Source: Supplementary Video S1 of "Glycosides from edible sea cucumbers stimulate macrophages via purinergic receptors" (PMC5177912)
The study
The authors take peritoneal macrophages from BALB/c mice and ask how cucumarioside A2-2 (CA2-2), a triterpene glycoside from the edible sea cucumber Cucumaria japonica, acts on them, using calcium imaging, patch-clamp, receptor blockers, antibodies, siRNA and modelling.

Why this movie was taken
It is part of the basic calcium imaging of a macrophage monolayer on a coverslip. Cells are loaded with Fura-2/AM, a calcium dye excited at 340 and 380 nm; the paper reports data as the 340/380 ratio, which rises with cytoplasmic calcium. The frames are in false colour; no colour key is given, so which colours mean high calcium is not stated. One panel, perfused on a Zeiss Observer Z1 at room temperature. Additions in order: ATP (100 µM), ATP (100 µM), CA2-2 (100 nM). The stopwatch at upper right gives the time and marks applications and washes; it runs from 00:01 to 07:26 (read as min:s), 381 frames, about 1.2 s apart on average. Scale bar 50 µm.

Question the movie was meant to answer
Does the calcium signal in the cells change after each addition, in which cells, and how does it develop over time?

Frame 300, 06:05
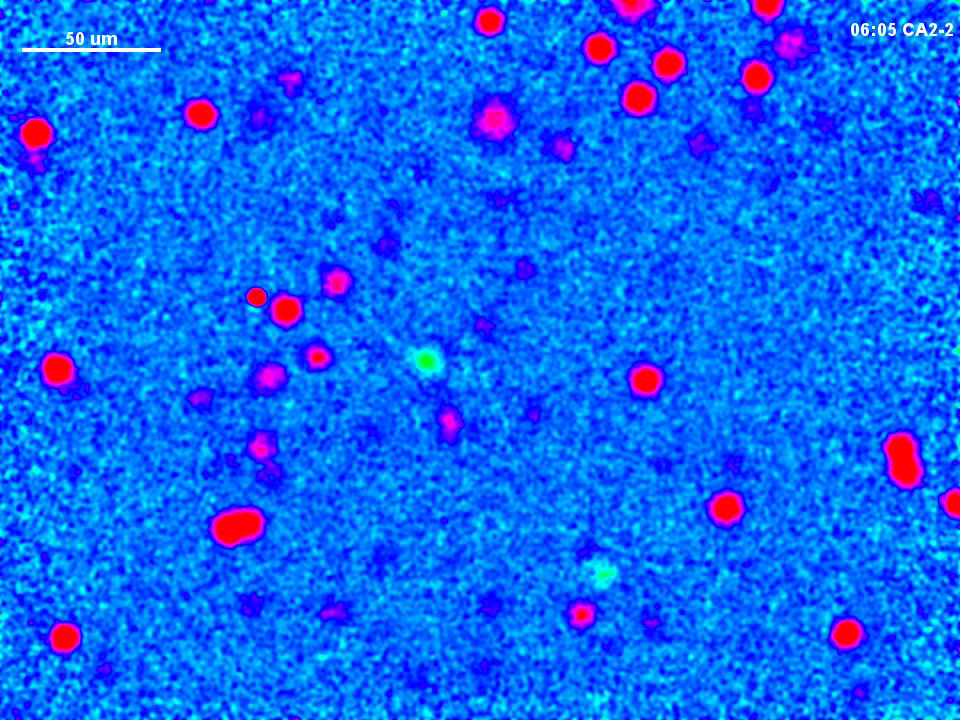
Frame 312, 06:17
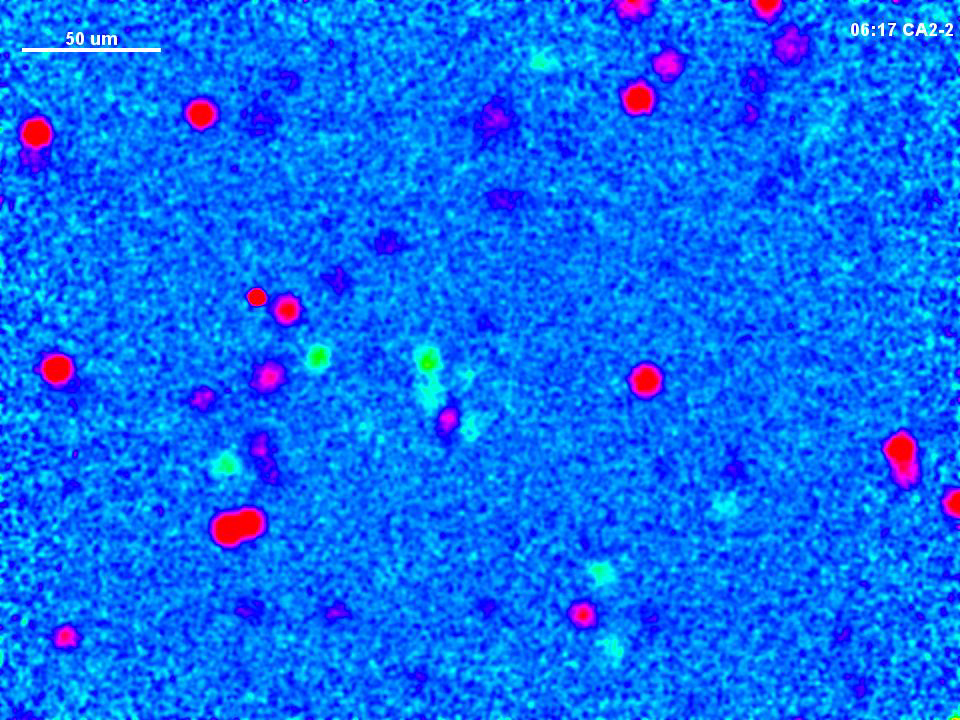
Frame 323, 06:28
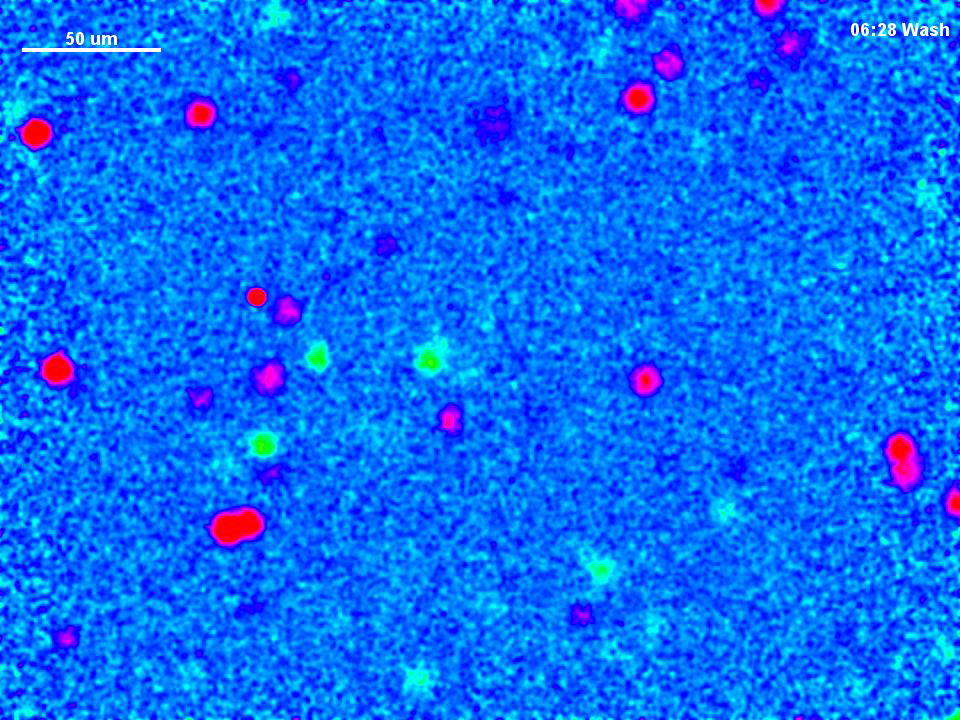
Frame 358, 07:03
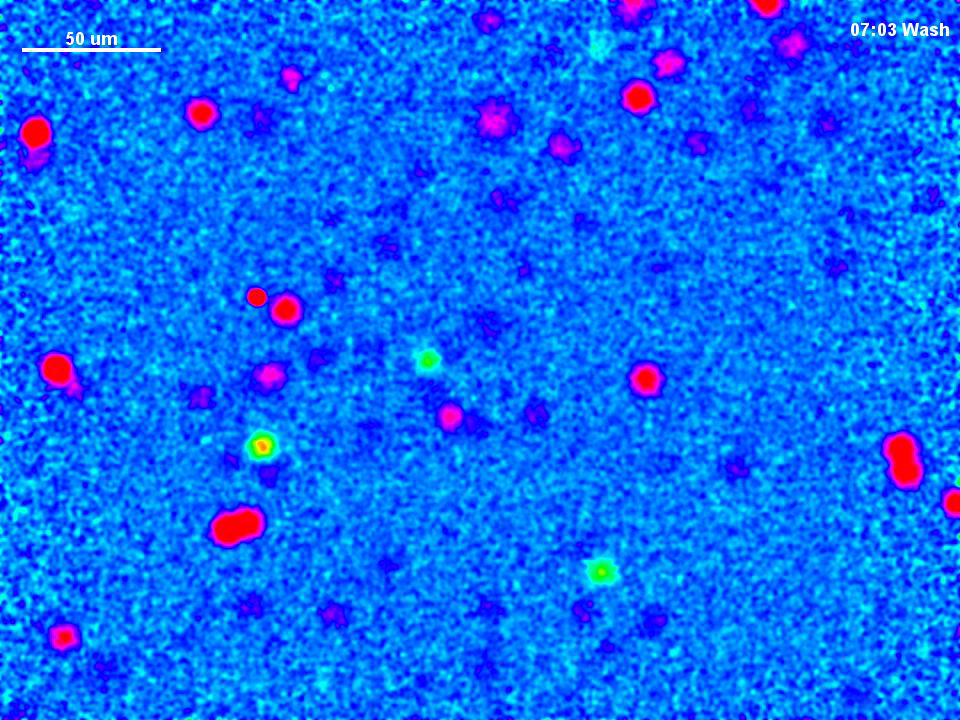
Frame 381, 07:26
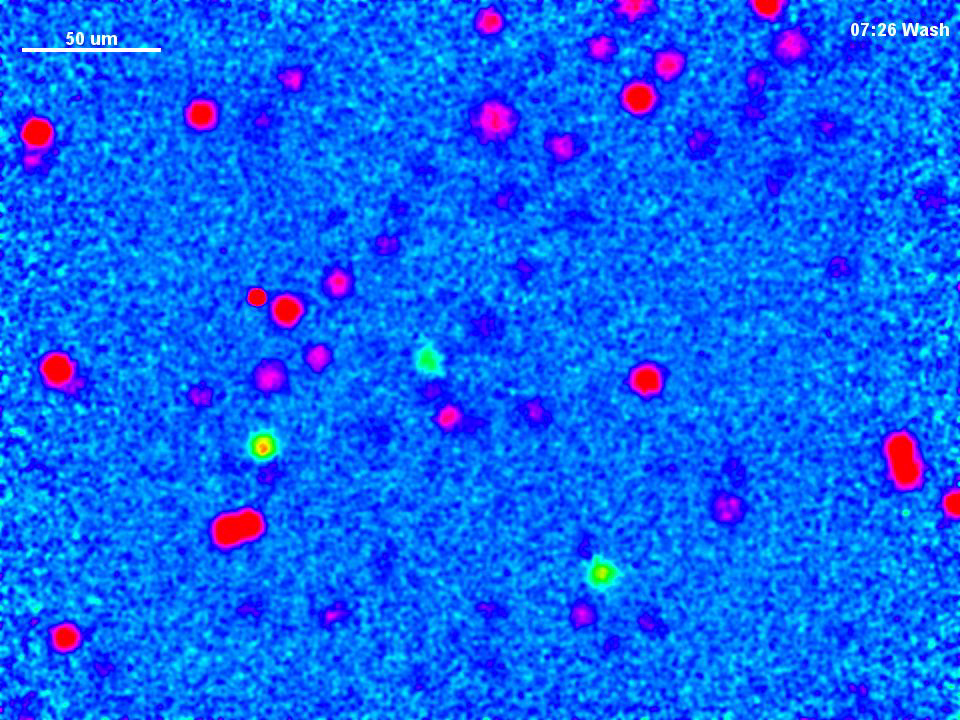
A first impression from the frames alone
Round cells that ignore two ATP doses respond after CA2-2, with Fura-2 shifts that reverse in place. Seen: most round cells hold their low-calcium Fura-2 signal through both ATP doses. From about 06:07 many weaken or vanish, and a lower-right cell and a left-centre cell cross to the high-calcium side. Several regain low-side signal at the same place by 07:26, so they kept their dye and were not swept away. Inference: CA2-2 acts on cells lacking an effective ATP response, so its route need not match the ATP receptor set that drives the faint cells, or these are another peritoneal cell type. The display limit could hide a small ATP rise in the most saturated cells, but less so in the smaller left-centre one.

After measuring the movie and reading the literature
Cells silent to brief ATP answer sea-cucumber glycoside
In one film of mouse peritoneal cells, 16 of 22 bright round cells shifted toward high calcium when a sea cucumber compound arrived, although 15 of those 16 had shown no detectable rise to two brief ATP pulses, and most were recovering in place when the film ended.

The source paper holds that CA2-2 raises calcium through P2X receptors of large mature macrophages. If so, cells that answer it should usually be able to answer ATP.

The tests that would settle the cause cannot be run here: there is no vehicle switch, no ATP of equal length, no blocker, no identity stain and no raw 340 or 380 signal. What follows establishes behaviour, not mechanism.

False colour was unwrapped into a signed scale at 80 positions. Of 57 faint cells, 52 rose at the first ATP pulse and 40 after CA2-2. Of 22 bright round cells, 16 moved toward high calcium after CA2-2, and 15 of those 16 had passed no ATP threshold; the other is a slow drifter. At 12 other start times the same test found 0-2. Without the four spontaneous or early cells it is 13 of 18.

Most round cells are clipped, and even the smaller cells 16 and 17 have small saturated cores. Unsaturated rim pixels were therefore tested: 12 of 13 stable responders were flat at the first ATP, where a change of 4-13% would have shown; cell 7 rose in one quadrant only, probably from a neighbour. Three of 16 rose clearly above background, which dye loss cannot give. Eleven recovered at least half by the end; 13 did one or the other. Cells 7, 9 and 21 did neither, so for them dye loss remains possible. The field barely moved.

Several results speak against a wide claim. Six round cells did not pass the CA2-2 test; cell 4's rim rose with ATP but lies beside responding cells. Cell 12 began before the label, and four cells reached half-rise at or after the wash label. ATP lasted 8 and 6 s, CA2-2 about 31 s. Among faint cells, 38 of 52 ATP responders also answered CA2-2 and the amplitudes correlate, as the P2X account predicts.

The paper partly anticipates the finding: without apyrase some patched cells ignore ATP, and CA2-2 evokes current under those conditions, which it explains by recovery of desensitised P2X. That reading, another leukocyte type, or a membrane effect all remain open. New here is only the pairing in identified cells of this one film; the figures viewed show averages, separate runs, or apyrase-treated cells in which CA2-2 alone did nothing.

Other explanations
1. P2X receptors desensitised by ambient ATP and restored by CA2-2, the paper's own account. For: no apyrase is mentioned for this film. Against: neighbours in the same bath answer ATP. About 30%.
2. ATP too short (8 and 6 s against 31 s). For: round cells reach half-rise 14-36 s after the CA2-2 label. Against: faint cells answer ATP in 3 s. Not excluded; about 15%.
3. Released ATP or another relay. Against: round cells do not trail faint ones (median frames 308.5 and 314, p 0.23), and added ATP does nothing. About 10%.
4. Hidden ATP rise under clipping. All 13 stable responders are partly saturated, but their rims were readable and flat in 12 of 13. About 7%.
5. Dye loss, detachment or focus. Against: 3 cells cross, 11 recover at least half, no shift, and cells 1, 18 and 20 are steady. Cannot be excluded in cells 7, 9 and 21. About 5% for the group.
6. Spontaneous change or flow. Real in 19, 21, 25, perhaps 12; 13 of 18 still respond without them. The two ATP switches are only short flow controls. About 7%.
These overlap: rivals 1-3 accept a calcium rise and concern its cause.

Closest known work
NEAREST, opened: PMC5177912 (source). Same: compound, dose, cells, and a statement that some patched cells ignore ATP while CA2-2 evokes current under those conditions. Left as new: the same identified cells followed through both agents by imaging, 15 ATP-silent CA2-2 responders among 22 round cells.
PMC5706031 (opened by keyword): same group, repeats that CA2-2 stimulates only large F4/80+ P2X-rich macrophages; no ATP-silent responders in the passages read.
PMC10668486 (opened by keyword): CA2-2 polarises macrophages, repeats P2X4 as target; no such comparison in passages read.
PMC4159031, PMC4377980 (opened by keyword): reviews; triterpene glycosides act on several channels and transporters, so another route is plausible; no single-cell ATP comparison in passages read.
PMC6891776 (opened by keyword): CA2-2 at 0.01-0.1 µM acts on Ehrlich tumour cells by blocking efflux; not calcium.
Abstracts only: PMC6334005 and PMC7816042 (plant glycosides as positive P2X4 and P2X7 modulators), PMC5835135 (mouse T cells vary in ATP sensitivity), PMC3309018 (B-1 cells predominate in the peritoneal cavity).

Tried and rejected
Hidden ATP rise: unsaturated rims flat in 12 of 13 stable responders, detection limit 4-13%. My first wording called cells 16 and 17 unsaturated; a check shows small saturated cores (17%), so it was withdrawn. Claim that crossing is general: narrowed to 3 of 16. Drift: below half a binned pixel. Repeated frames: none. Perfusion front: no significant rank correlation of onset with x or y. Relay delay: not seen. Spontaneous null at 12 other start times: 0-2 of 22. Size as identity: half-height diameters 7.6-7.7 µm for 16 and 17, about 9-12 µm for the more saturated cells and 6-9 µm for faint cells, but clipping broadens discs, so undecided. No paper on ATP-silent CA2-2 responders appeared in the searches.

